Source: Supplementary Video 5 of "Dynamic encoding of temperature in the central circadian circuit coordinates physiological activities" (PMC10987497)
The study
The authors image calcium in clock neurons of living adult flies by two-photon microscopy while a Peltier-driven metal plate changes the temperature, and relate neuronal activity to locomotion and sleep.

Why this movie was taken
To record two groups of clock neurons, DN1a and DN3, together with behaviour during heating. A head-fixed fly, tested at night (ZT17-19), walks on an air-supported ball. DN1a (R23E05-GAL4) + DN3-spl drives the calcium sensor GCaMP6s in DN1as and most DN3s. Top left: camera view of the patterned ball. Top right: pseudocolour GCaMP image (blue low, red high); DN1a and DN3 are labelled, arrows mark DN1as. Bottom left: GCaMP traces, DN1a black and DN3 red, following the label colours. Bottom right: temperature and velocity traces. The temperature is stepped up and later returned; the paper's standard heating is 22 to 30 °C, but no values are printed here. No clock or scale bar is shown.

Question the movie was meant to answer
Do DN1a calcium, DN3 calcium and walking change when the temperature changes, and how do they relate in time?

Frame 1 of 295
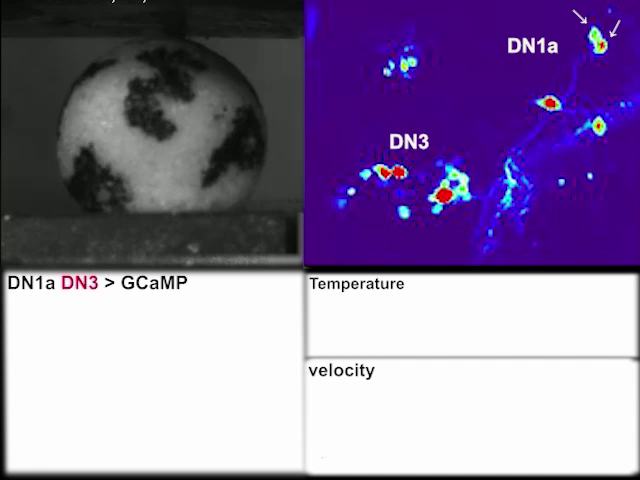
The system is part of the fly's central clock network, watched while the animal is free to walk. Each brain hemisphere has two DN1as and a much larger, more lateral DN3 population. Their molecular clocks set when they are excitable, and their outputs help time sleep and activity. In other work, DN1as receive cold signals relayed from thermosensors in the antenna, and some DN3s promote sleep. Temperature could therefore reach behaviour through these cells. Here, heating at night, when flies usually rest, tests whether either group changes its calcium, and whether walking changes before, with or after it.

GCaMP6s reports calcium in the paired DN1a somata and scattered DN3 somata, along with fine neurites and a branching arbor beside the DN3 cluster. Several DN3s and other, unlabelled cell bodies already give strong signal, while one DN1a is brighter than its partner. These differences may reflect sensor expression or focal depth as much as resting calcium, so only change within a cell will be informative.

The traces are essentially empty, so this is probably the pre-heating baseline. The velocity plot holds only a speck near its floor, which hints at little walking, but a single view of the ball cannot show whether the fly is moving.

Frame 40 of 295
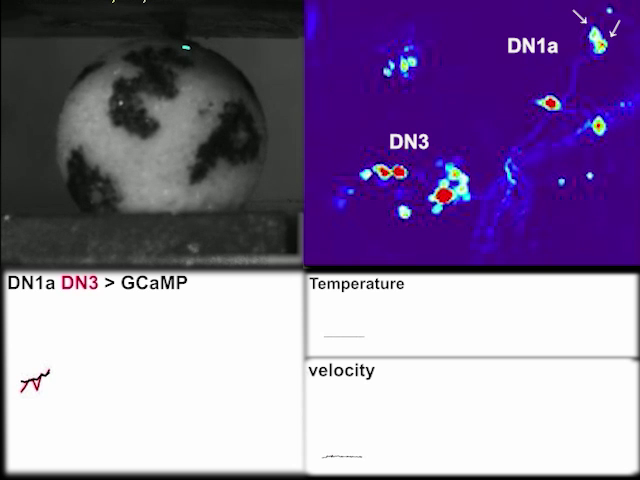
The fly is resting and the clock neurons are still in their pre-heating state: the temperature trace is flat, so nothing here can be a heating response. The ball turns slightly at the start and then barely moves, and velocity stays at its floor, as expected for a fly at night. This settles the earlier doubt about whether it was walking.

Calcium is not perfectly steady. The DN1a trace drifts gently upward, while the DN3 trace rises, dips briefly and recovers. With no scale, these could be spontaneous activity, since clock neurons fire without external drive, or measurement noise.

Both DN1a somata in fact look slightly dimmer by the end, although their trace has edged up, so the drift is not a convincing rise in DN1a activity. The arbor beside the DN3s and one faint DN3 soma also fade as other DN3 somata and a small spot above the DN1as brighten. Such mixed changes suggest a slight focal drift at least as much as altered activity, so a later response must clearly exceed this wander.

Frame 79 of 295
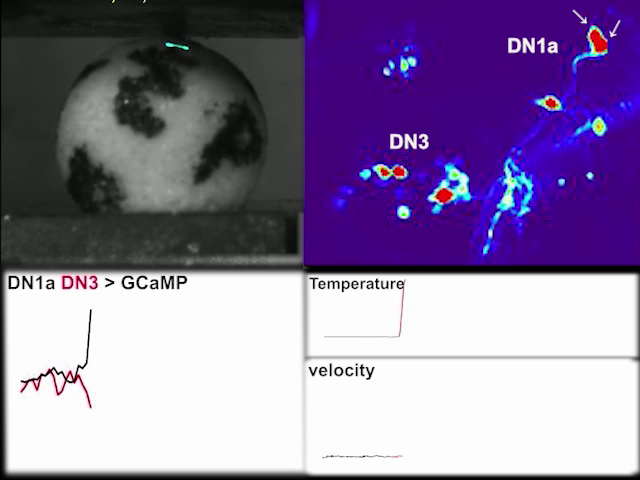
Heating has begun, and the DN1as respond almost at once. As temperature climbs steeply from its flat baseline, the DN1a trace jumps within a sample or two, far beyond its earlier wander. Both DN1a somata brighten together, as do the neurite leaving them and the arbor near the DN3s, while neighbouring somata barely change. That pattern argues against focal drift and suggests the arbor consists largely of DN1a processes, with calcium rising throughout the cells as they depolarize. In other work, cold-relay neurons inhibit DN1as, so warming may release that inhibition; heat-activated input or direct warming of the cells could also contribute.

DN3 calcium moves the opposite way, dropping slightly below its previous range. The decline seems to start just before the step and several DN3 somata dim only modestly, so inhibition by heat or by DN1as is not yet established.

Velocity stays at its floor, so the DN1a rise precedes any walking and cannot be a consequence of it.

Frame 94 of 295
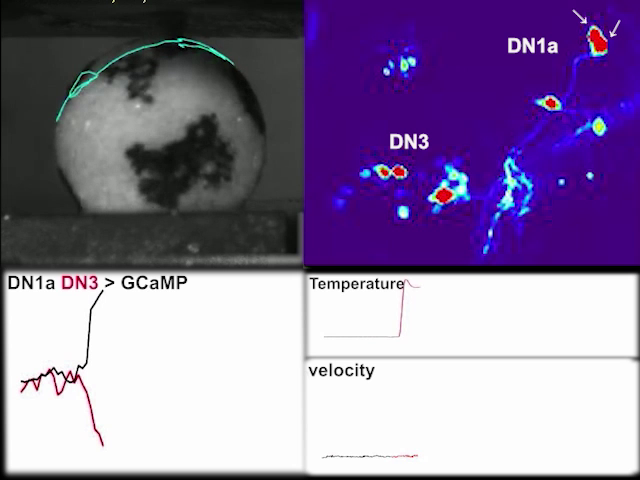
The two clock groups now respond to heat in opposite directions: DN1as stay excited while DN3s become quieter. Temperature overshoots slightly and settles at a warm plateau, yet DN1a calcium keeps climbing, though more slowly than its initial jump. The response therefore outlasts the warming phase, although slow GCaMP6s kinetics may contribute. The DN1a neurite dims somewhat while the somata remain at the top of the display range, so calcium in the process may be decaying sooner than in the cell bodies.

DN3 calcium falls far below its earlier wander, making a heat-linked decrease much more convincing than before. Reduced excitatory drive or inhibition, perhaps through DN1as, could explain it, but opposite signals alone do not show a connection.

The fly barely moves the ball through most of this interval, then turns it substantially at the end. Both calcium changes thus precede this movement. The velocity trace has not yet risen, so sustained walking is not established.

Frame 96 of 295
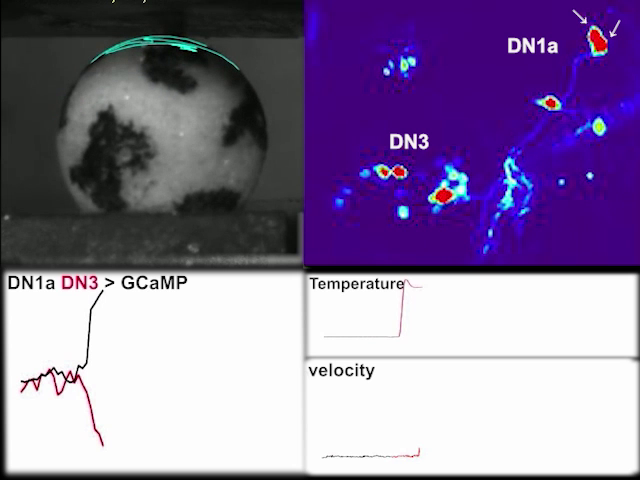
The fly has now begun to move in the warmth: the ball turns to a new face and velocity shows its first clear, still small, upward step from the resting floor. This supports the earlier hint of movement, although one brief step could be a posture adjustment or the start of a walking bout.

Temperature had already reached its plateau, and both the DN1a rise and the DN3 fall were well under way. Movement therefore did not trigger either calcium response. The delay fits warmth gradually shifting the resting fly toward arousal, with active DN1as and quieter, possibly sleep-promoting DN3s contributing. Warm-sensing pathways that bypass both groups could equally drive it, so the order alone does not show cause.

Neither calcium trace gains a new point, and the DN1a somata remain at the top of the display range, so any calcium change locked to movement onset cannot be judged yet. The cells do not slide sideways as the fly moves, which argues against lateral brain motion. Two faint DN3s at the group's outer edge begin to brighten, however, so movement could be shifting the focal depth slightly, or these cells could be responding.

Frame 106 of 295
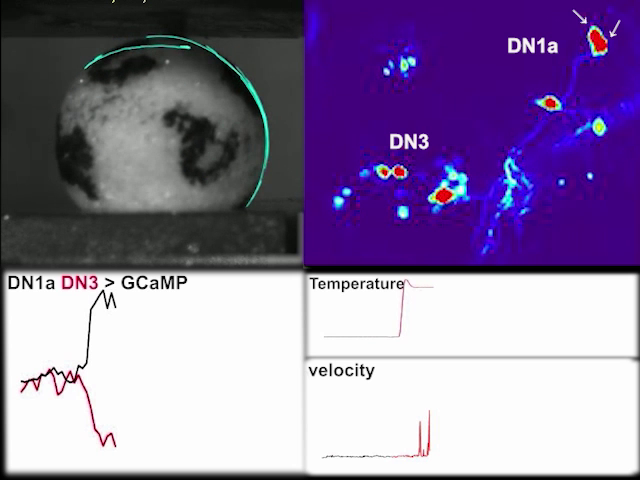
The warmed fly has moved from a first twitch into bouts of walking, while its clock neurons hold the states they reached earlier. Velocity shows a sharp burst, a return to near rest with small bumps, then a taller burst. The ball pauses, then shows a new face in nearly every view, so a lone posture adjustment now looks unlikely. Temperature is flat throughout, so the bouts are not timed by further warming. Sustained warmth has probably raised arousal, making walking more likely.

DN1a calcium stops climbing and wavers near its peak, while DN3 calcium wavers near its minimum. Neither shows a change matching the size of the walking bursts, although GCaMP6s and sparse sampling could hide brief ones. At the end both traces dip together, which argues against strict moment-to-moment opposition.

The two small DN3s at the group's outer edge brighten further despite the low group signal. Their rise came with the start of walking, about twenty frames after the temperature step. DN3s may therefore respond differently from one another, some perhaps in step with movement, though a slight shift in focus as the fly walks could contribute.

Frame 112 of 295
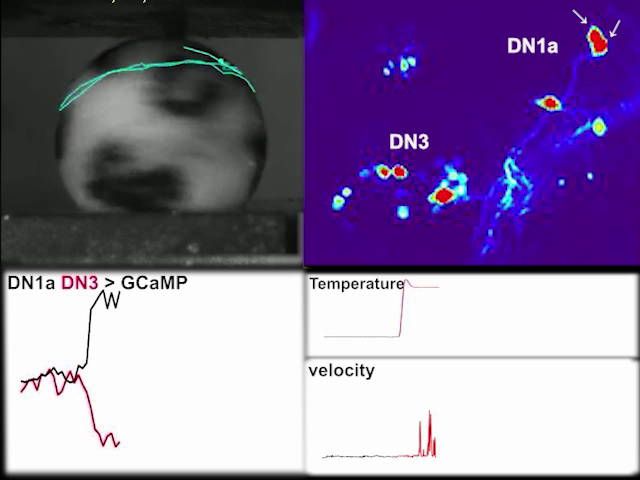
The fly keeps walking in the warmth, in uneven bouts rather than at a steady pace. After the tallest burst, velocity falls sharply and then rises again in smaller peaks, less than half as high. The ball shows a new face in each view and is smeared sideways at the end, as expected if it is spinning fast. With temperature flat, internal arousal or locomotor circuits probably set the timing of each bout, while warmth makes walking more likely.

The clock neurons hold their heated states. Each trace gains one point: DN1a calcium returns toward its peak and DN3 calcium edges up from its minimum. After their joint dip, they now rise together, which could reflect shared input, slight tissue movement or noise. Both steps are small beside the heating response, and neither tracks the weaker bursts.

Both outer DN3s brighten further, modestly supporting varied responses within this group, though focus could still contribute.

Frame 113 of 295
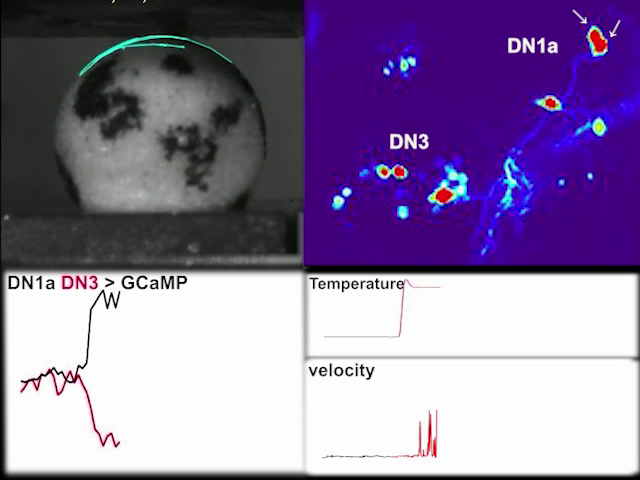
The warmed fly launches another strong burst of walking, so the weaker movements just before it were not the start of a return to rest. Velocity jumps from those low peaks to about the height of the tallest earlier burst. The ball, smeared a moment ago, now shows a sharp new face, which suggests that the fast spin was brief, although the velocity trace has not yet come back down.

Temperature stays flat, so no new thermal step triggered this burst. Sustained warmth probably keeps the fly aroused while its locomotor circuits start and stop individual bouts.

A fresh calcium image appears with the burst, but neither trace has gained its matching point. The DN1a somata stay at the top of the display range, most DN3s look unchanged, and the outer pair and the arbor dim only slightly. Neither group therefore shows an obvious change with this burst, though a DN1a change could be hidden by saturation. Walking can change faster than calcium is sampled here, so the movie can relate calcium to the overall active state better than to single bursts.

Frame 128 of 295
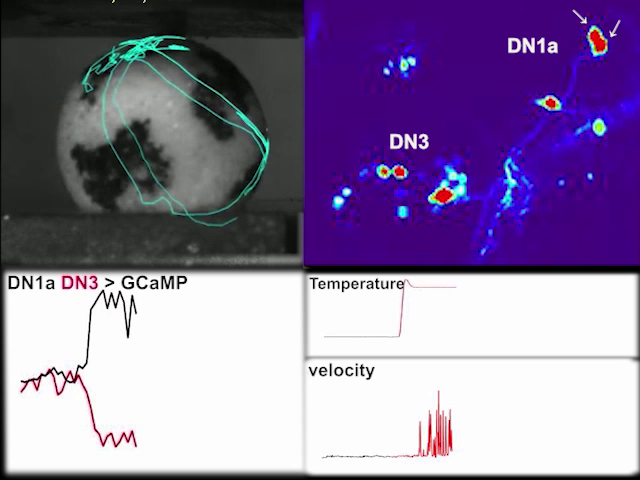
The fly is now in sustained, vigorous walking, with frequent strong bursts replacing the earlier scattered ones. Velocity reaches its tallest peak yet, then keeps spiking, with only brief returns toward rest. The path drawn over the ball, probably its tracked rotation, loops and changes direction, suggesting that the fly also turns. Temperature stays flat, so warmth appears to maintain arousal while locomotor circuits time each burst.

DN1a calcium drops sharply just after the tallest burst, losing roughly half its heat-evoked rise, then recovers within a sample or two and slips again. A brief pause in DN1a firing, perhaps from walking-related inhibition, is possible. However, an unlabelled soma and the arbor dim and recover in the same samples, so tissue movement during the burst probably contributes. Later large bursts bring no equal dip, which weakens a fixed link to walking.

DN3 calcium wavers near its minimum and does not rise to mirror the dip. DN3 suppression therefore does not follow DN1a activity moment to moment, although the two groups keep their opposite heated states overall.

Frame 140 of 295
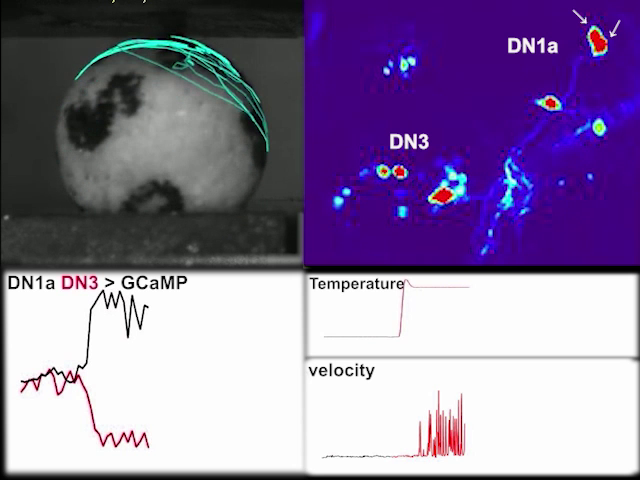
The fly stays strongly aroused under constant warmth, and its DN1as remain excited but less steadily than before. Velocity keeps spiking, with two new bursts close to the record peak and returns toward rest between them.

DN1a calcium continues its slip into a second trough, nearly as deep as the first, then rebounds within a sample or two. My earlier point that later walking brought no equal dip needs revising. Even so, this trough falls among moderate bursts, and calcium recovers as the taller ones appear, so large bursts do not reliably suppress DN1as. Intermittent inhibition or tissue movement could explain both dips. The rebounds now reach slightly lower levels, perhaps the first sign of adaptation to sustained heat, although too few points exist to be sure.

DN3 calcium rises slightly and falls back within its low range. DN3s therefore stay suppressed despite the DN1a fluctuations, which favours a sustained heat-driven influence over moment-to-moment control by DN1as.

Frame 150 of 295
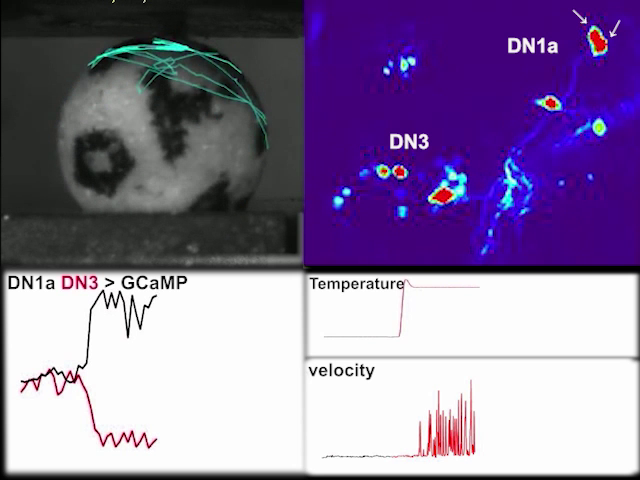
The DN1as remain strongly excited under constant warmth, and their calcium now climbs back close to its earlier peak. This weakens my suggestion that the lower rebounds were the start of adaptation: input driving the DN1as has probably persisted, and the troughs were transient interruptions.

The fly also reaches its fastest walking so far. After a short lull, velocity shoots to a new record and a lower burst follows, while the ball smears in a fast spin and then keeps turning. DN1a calcium is recovering around this burst rather than collapsing, which further argues that vigorous walking does not reliably inhibit these cells. With temperature flat, locomotor circuits still seem to set when each burst occurs.

DN3 calcium rises slightly from its low but stays within its suppressed range. Both groups thus edge upward together at the end while keeping opposite overall states, so the sustained effect of heat remains clearer than any moment-to-moment coupling between them.

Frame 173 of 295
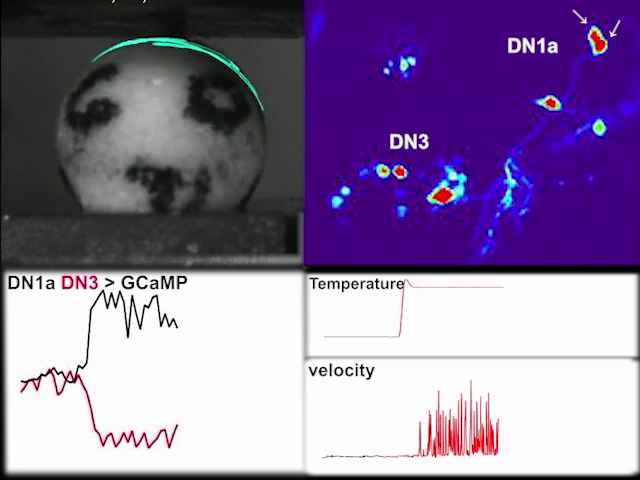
The DN1as are losing part of their heat excitation although the warmth persists, so adaptation looks likelier than I judged in my last note. DN1a calcium falls from near its peak and then wavers for several samples about a third below it, relative to its heat-evoked rise, without the quick rebound of earlier dips. The neurite leaving the somata fades too. Sensory adaptation, weaker excitatory drive or returning inhibition could each explain this. Some focal drift is possible, because an unlabelled soma and its process nearby also dim.

DN3 calcium dips once more, then climbs to its highest level since heating, still well below baseline. Bleaching would not raise it, so the two groups may be converging slightly, though a single DN3 point could be fluctuation.

The fly keeps walking in frequent bursts below its record, with smaller ones at the end. Partial DN1a decline therefore does not stop walking, which suggests that arousal does not need peak DN1a activity.

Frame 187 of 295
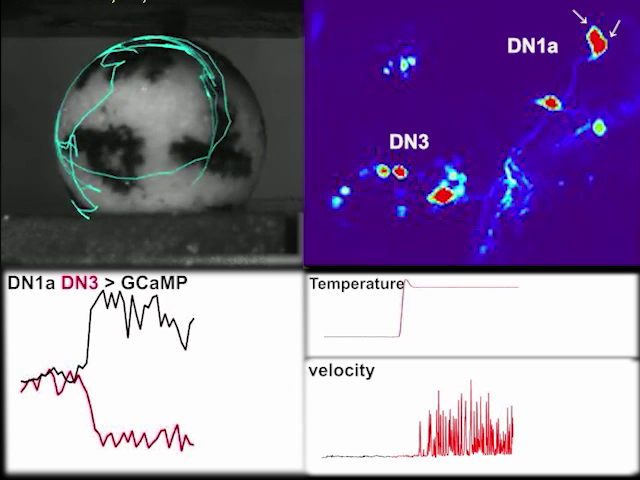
The DN1as are still heat-excited, but their activity is now unstable. With temperature flat, DN1a calcium slides to its lowest point since the heating jump, keeping only about a third of its evoked rise, then recovers within a couple of samples to roughly two thirds. Adaptation alone should not reverse this quickly, so fluctuating excitatory or inhibitory input probably acts on top of any slow decline. The DN1a neurite is clearer at the end, as expected if calcium returned, but the unlabelled process nearby brightens too, so a focal shift may contribute.

DN3 calcium falls straight back to its floor, then wavers there. The convergence I suggested last time was therefore a fluctuation, and DN3 suppression persists through even the deepest DN1a trough.

The fly keeps walking through that trough in mostly low bursts, and a taller burst appears around or after the DN1a recovery. This could reflect shared arousal, but earlier bursts showed no such order.

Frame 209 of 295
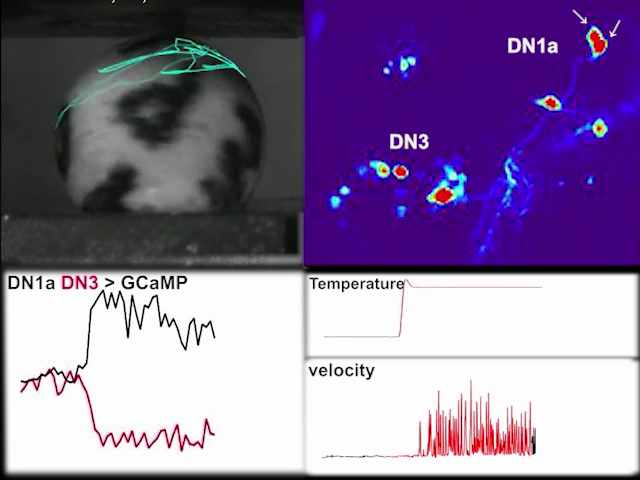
The DN1as remain partly heat-excited but unstable, keeping roughly a third to two thirds of their evoked rise. Their calcium drops nearly to its earlier trough, rebounds at the next sample, wavers, then slips again. Such quick reversals under flat temperature again favour fluctuating input on top of partial adaptation, although tissue movement could contribute.

DN3 calcium briefly reaches its highest level since heating, then falls partway back, still well below baseline. DN1a calcium is relatively high then, so reduced DN1a activity does not explain this DN3 rise. One outer DN3 ends brighter, but an unlabelled soma does too, so a focal shift is possible.

The fly keeps walking, with some taller bursts and then lower ones at the end, while the smeared ball shows it is still moving fast. The newest velocity points return to the pre-heating marking, probably signalling that heating is ending. Temperature has not visibly fallen, so nothing here can yet be called a cooling response.

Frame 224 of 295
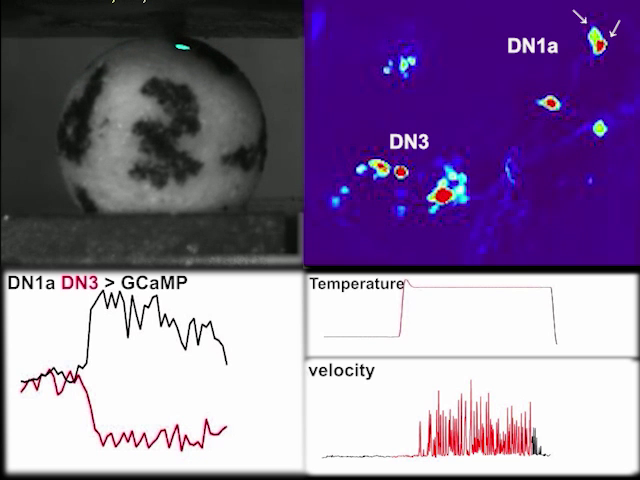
The DN1as lose nearly all their heat excitation as the plate cools rapidly, and the fly comes to rest. Temperature falls slightly below its starting level. DN1a calcium was already slipping on the plateau, but plunges almost to baseline within about a sample of the plotted cooling, beyond its earlier troughs. One DN1a soma leaves the top of the display range, and the neurite and arbor fade, supporting their DN1a origin. Cold relays that inhibit DN1as probably re-engage, adding to loss of warm drive. An unlabelled soma and process also dim, so a focal shift may contribute.

DN3 calcium rises only modestly and stays well below baseline, although a few DN3 somata begin to brighten. DN1as are still falling and only a sample or two lie within the cooling, so it is too early to say whether DN3s are released as DN1as quieten.

Velocity decays through small bursts to its floor, and the ball stops shortly before the plotted temperature drops. That order would argue against cooling as the trigger. However, velocity's own heated marking ended about a dozen frames before the plotted drop, so the panels may be misaligned and the stop may really follow the end of heating. The DN3 trace is still low at rest, so DN3 reactivation was probably not needed for the fly to stop.

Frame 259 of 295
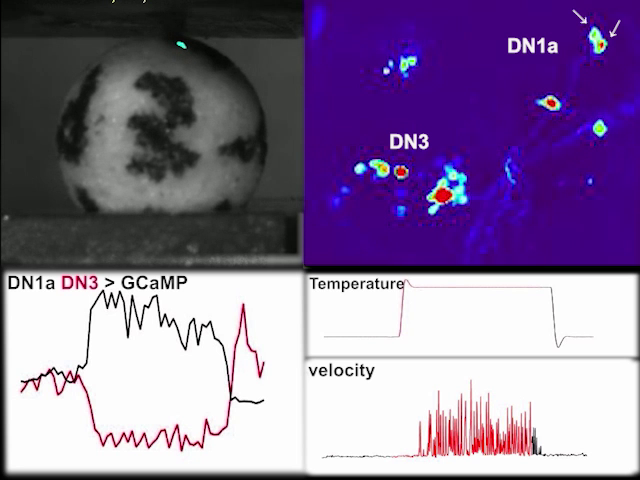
Cooling switches the two clock groups into the reverse of their heated states: DN3s rebound while DN1as drop below their resting level. DN3 calcium shoots from its suppressed range to far above baseline within about four samples, overshooting by more than it had been suppressed, and the large DN3 and a neighbouring soma brighten early in that rise. The DN3 signal peaks after the temperature undershoot, then decays to near baseline, so it is a transient rather than a new steady state. Cold-activated input, rebound after prolonged inhibition, or both probably drive it.

DN1a calcium finishes its plunge below baseline, by roughly a quarter of its earlier heat-evoked rise, and stays there with almost none of its earlier wavering, as expected if cold relays inhibit these cells. The steepest DN3 rise comes as DN1as reach their floor, which fits release from DN1a inhibition. DN3s then decline while DN1as stay low, however, so another process must also shape them.

Velocity stays at its floor, with only a slight late shift of the ball. The DN3 surge follows the stop in walking, so it cannot have caused it but may help maintain rest.

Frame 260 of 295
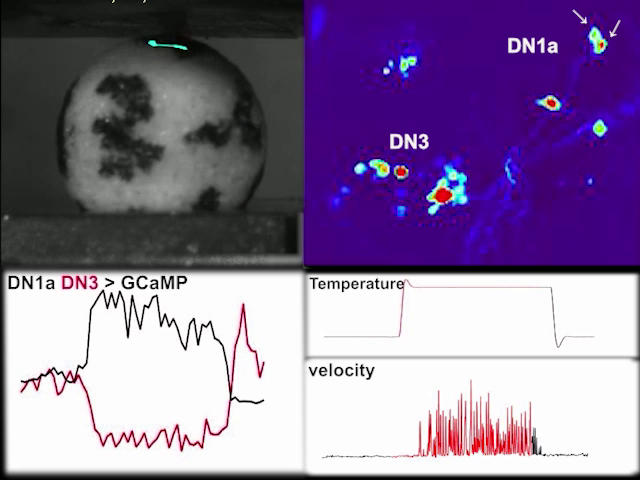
The cooled fly makes a small movement but does not resume walking. The ball rotates sideways by a modest angle, and its markings stay at about the same height, so this is mostly a turn rather than a forward stride. It continues the slight late shift noted before. Velocity stays at its floor, unlike in the warm bouts, so a brief turn or posture adjustment in an otherwise resting fly is most likely, although passive drift of the ball on its air cushion is possible.

Temperature is flat again near its starting level, so no new thermal step prompted the movement. Resting flies also shifted the ball slightly before heating, which suggests occasional small movements belong to this low-activity state.

Neither calcium trace gains a point and the DN1a and DN3 somata look unchanged, probably because the same calcium image is still being shown. Whether either group responds to this movement cannot be judged yet.

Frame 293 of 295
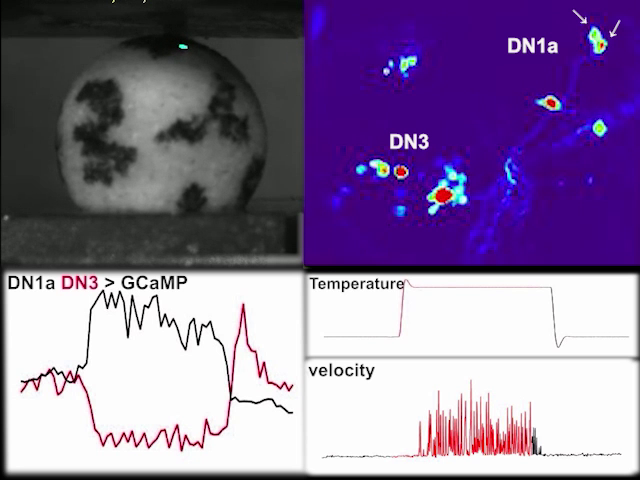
The clock circuit is settling after the cooling shock, but the two groups end in different states. DN3 calcium finishes its stepwise decay and wavers around or just below its pre-heating level, while a small outer DN3 dims. The surge therefore tracked the temperature change rather than the cool temperature itself, as expected if its drive adapts or a post-inhibitory rebound fades.

DN1a calcium, instead of holding the floor I described earlier, slips in small steps to clearly below its starting level although temperature is steady. Lasting inhibition, or reduced excitability after prolonged firing, could explain this. Bleaching or focal drift could add to it, especially because the DN1a neurite and arbor look slightly clearer while the trace falls. With DN3s no longer elevated, their activity is unlikely to be what holds DN1as down.

The fly stays at rest, velocity at its floor and the ball nearly still after a slight further turn. Rest outlasts the DN3 surge, so continued high DN3 calcium is not needed to maintain it.

